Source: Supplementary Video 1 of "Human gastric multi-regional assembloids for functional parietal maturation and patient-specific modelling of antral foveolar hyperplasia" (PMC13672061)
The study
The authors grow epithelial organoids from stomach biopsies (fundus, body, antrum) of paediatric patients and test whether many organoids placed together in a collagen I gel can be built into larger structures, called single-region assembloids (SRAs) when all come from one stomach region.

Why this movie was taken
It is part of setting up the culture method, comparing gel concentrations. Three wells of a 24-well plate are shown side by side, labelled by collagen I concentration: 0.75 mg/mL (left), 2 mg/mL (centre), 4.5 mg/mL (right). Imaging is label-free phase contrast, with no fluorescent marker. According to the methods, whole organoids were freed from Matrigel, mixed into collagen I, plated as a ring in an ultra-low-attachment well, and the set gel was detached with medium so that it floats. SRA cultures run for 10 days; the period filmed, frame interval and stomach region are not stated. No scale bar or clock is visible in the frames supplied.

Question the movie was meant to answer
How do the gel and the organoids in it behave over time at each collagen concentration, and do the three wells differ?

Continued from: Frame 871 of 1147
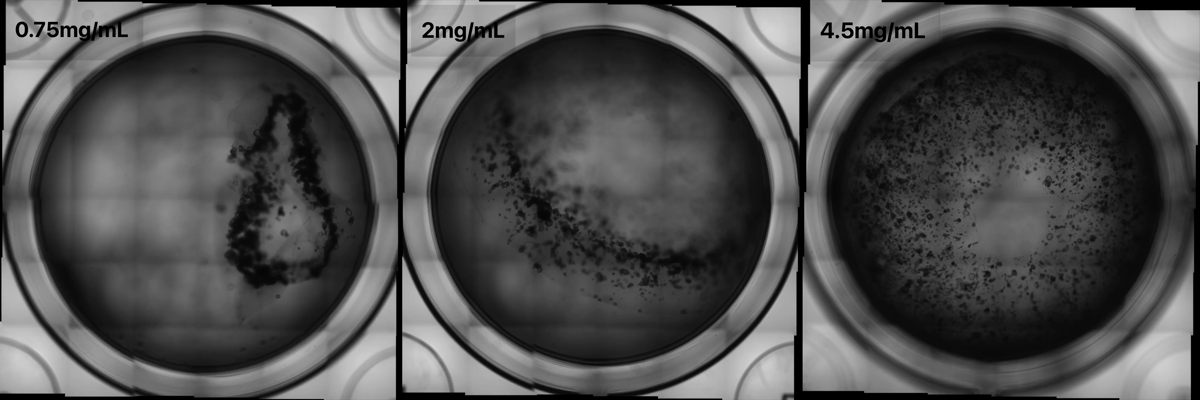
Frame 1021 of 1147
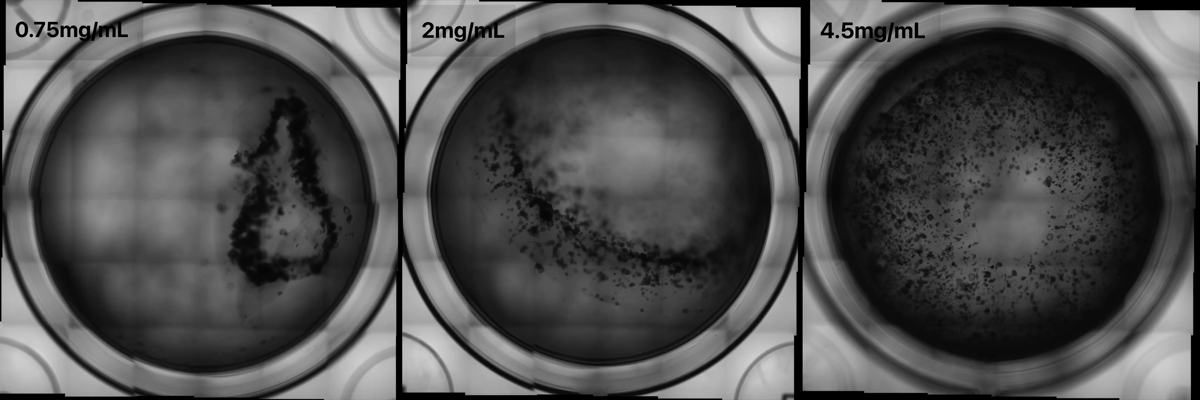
The organoids in the softest gel are still drawing their matrix in, somewhat more slowly than before. At 0.75 mg/mL the upper end of the loop edges down, the lower end edges up, and the outer margin of the organoid-rich limb creeps inward. The loop loses about another 4% of its length. The opposite limb shortens too and comes slightly inward, so the loop now closes from every side. This slow convergence fits sustained basal traction that gradually packs loose collagen, though some rolling of the organoid-rich limb could add to it. Clumps keep bumpy outlines, so closer packing still does not show epithelial fusion.

At 2 mg/mL individual organoids can be followed along the arc, and they keep their neighbours, drawing together by only about 1%; the brightening above the arc is illumination. The 4.5 mg/mL organoids also stay dispersed. One of them, clear-centred before, has darkened in the middle, perhaps as its lumen shrinks or fills with shed cells, which do collect in the lumens of paediatric gastric organoids [PMC7831693]. Both gels fit greater matrix resistance, but crowding differs between wells too, so concentration may not be the only cause.

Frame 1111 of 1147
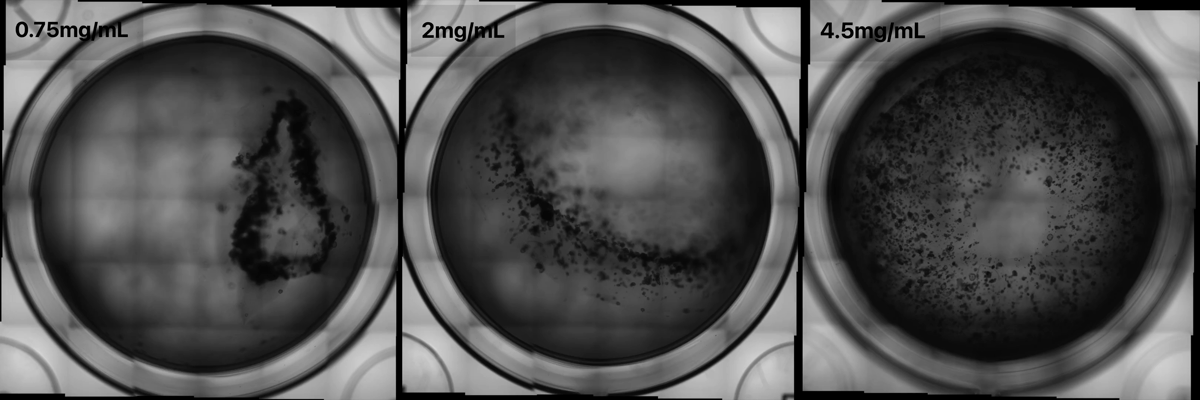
The softest gel is still compacting, at nearly the same slow rate as before, so the organoids' pull has not yet been balanced by the collagen's resistance. At 0.75 mg/mL the upper end of the loop moves down and the lower end up, shortening it by a little over 2%, while both limbs edge inward and the isolated organoids inside hardly move. The rate is lower than at its fastest, which would fit gathered collagen becoming denser and usually stiffer, so that the same basal traction moves it less; weaker pull by the cells would look the same. The gel does not relax back, and the clumps keep their bumpy outlines with no clear epithelial fusion.

At 2 mg/mL individual organoids keep their neighbours along the arc. Its darkest clump does not gather nearby organoids, so it is probably an early aggregate or overlap in depth rather than a centre of active contraction. The 4.5 mg/mL organoids stay dispersed around their open centre. The lasting difference fits matrix resistance, with unequal crowding and gel folding still unexcluded.

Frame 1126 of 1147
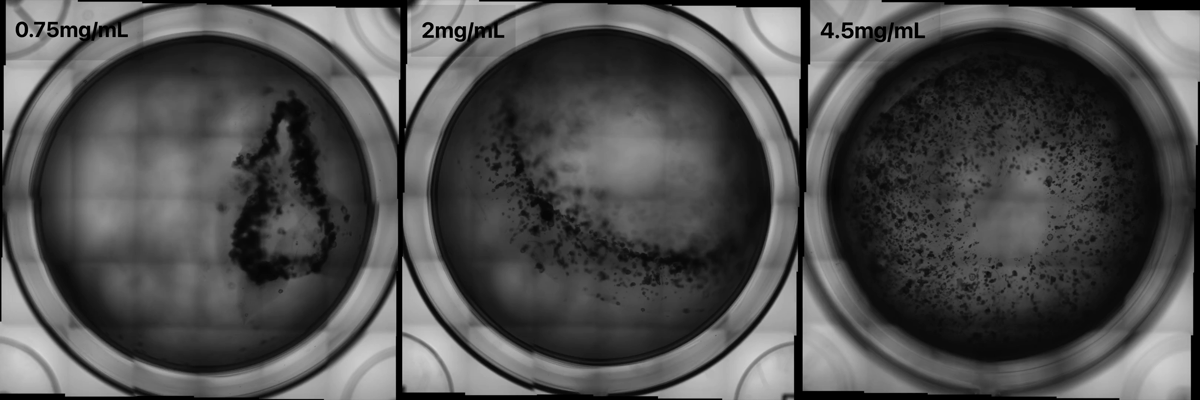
The organoids in the softest gel continue their slow pull, and the other two gels stay essentially still. At 0.75 mg/mL compaction over this short interval is under 1%, too small to see by eye, but its rate is only slightly below that of the long interval before. So brief a span therefore looks still without being a plateau. The shifting bright patches beside the loop are illumination, not changes in the matrix.

Where the loop juts outward in its upper half, a few organoids still show separate dark rims around clear centres. These epithelia have probably kept their own lumens despite tight packing, so they give no sign of fusion there; the denser parts of the band are too opaque to judge.

The 2 mg/mL arc and the dispersed 4.5 mg/mL organoids keep their spacing.

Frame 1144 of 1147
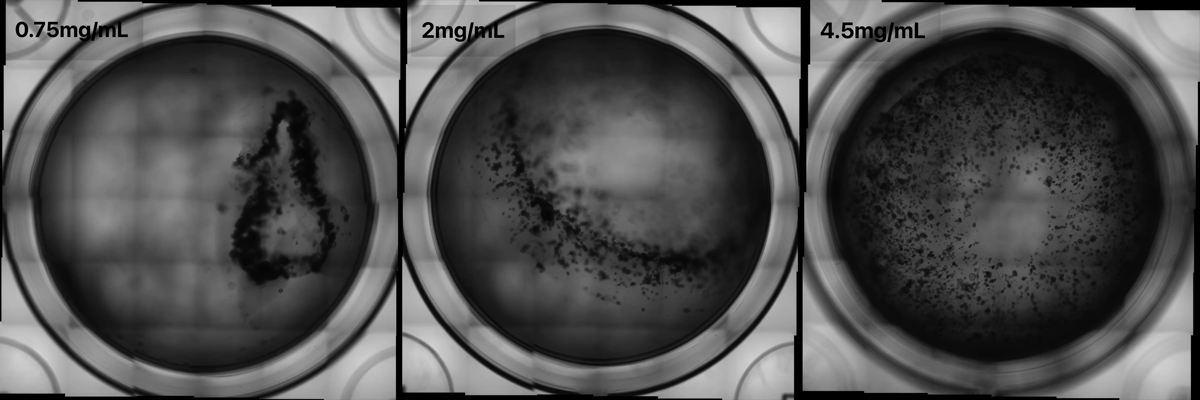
The softest gel is still creeping inward as the recording nears its end, by well under 1% over so short a span, so the organoids' pull is slowed but not yet fully held by the collagen. At 0.75 mg/mL the loop keeps its compacted outline without relaxing.

At 2 mg/mL individual organoids, including the small clusters flanking the arc's darkest clump, keep their neighbours. Those toward the well centre stay blurred, so this gel still spans several depths, and thinning or thickening of it could have gone unseen from above. The 4.5 mg/mL organoids remain dispersed around their open centre.

Over the whole movie, the softest gel compacted strongly and slowly after an early passive unfolding, until the area its organoids occupy was about half. The 2 mg/mL arc drew in by only about 7%, all of it after frame 445, and the 4.5 mg/mL gel did not contract. That order fits basal traction reshaping a sparse network more easily than a dense one, but unequal crowding and folding leave concentration unproven as the sole cause. Epithelial fusion was not resolved in any well.

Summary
Human gastric organoids are epithelial balls whose basal cells can probably grip collagen through integrins and pull on it with actomyosin. In a floating gel, these small pulls can add up to compaction if the network is weak enough. In related work, fetal gastric organoids in floating 0.75 mg/mL collagen rings contracted the gel and fused into a tube within 10 days [PMC10673726]. Frame numbers are the only times available.

At 0.75 mg/mL, a collapsed ring opened abruptly into a loop between frames 61 and 73, probably by passive unfolding. The loop then slid slowly while its ends began to approach, about 5% by frame 301. After that it also narrowed. Between frames 97 and 1144 it became nearly 30% shorter and about a quarter narrower, so its organoids ended in roughly half the area. Compaction was fastest between about 445 and 870 and about half as fast at the end.

At 2 mg/mL, the arc slid toward the well centre before frame 17, then held its size until 445 and drew in by only about 7% afterwards. At 4.5 mg/mL, organoids stayed dispersed around an open centre without contraction, but some opened clear lumens.

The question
The movie answers this partly. The wells clearly differ: the softest gel compacts into a small, dense loop (frames 97, 445, 871, 1144), the middle gel keeps a broad arc with slight compaction (compare 445 with 1144), and the stiffest shows none (frame 97 against 1144). This order fits denser collagen resisting similar epithelial pull.

The cause is less clear. With one well per concentration, and crowding and folding unequal from frame 1, concentration cannot be isolated. Settling or rolling may contribute to the movements. Organoids crowd together at 0.75 mg/mL, but the band is too opaque to show whether their epithelia fuse.

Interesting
Compaction at 0.75 mg/mL looks lopsided because mainly the organoid-rich limb moves sideways. Yet the opposite limb shortens along its length about as much, and after about frame 745 it also comes slightly inward. Both limbs therefore probably pull, on top of an early slide of the whole loop. I am fairly sure of the movements, less of the cause. Beads in the collagen, controlled seeding, blebbistatin and organoid-free gels would test this.

Compaction slows late but does not stop by frame 1144. Gathered collagen may stiffen and resist more, or the cells may weaken. I am fairly sure of the slowing, unsure why. A longer recording would show whether a plateau comes; adding blebbistatin then would show whether the gel recoils, and rheology and collagen imaging would show stiffening.

At 4.5 mg/mL some organoids turn from solid balls into wider rings, mostly between frames 163 and 445, while neighbours in the same gel look unchanged. At least one darkens again by 1021. Epithelia can thus probably open lumens even where they cannot gather. I am fairly sure for these few and unsure how general it is, since focus and illumination also change. Tracking single organoids in three dimensions, with EdU and viability staining, would separate growth, lumen swelling and death.

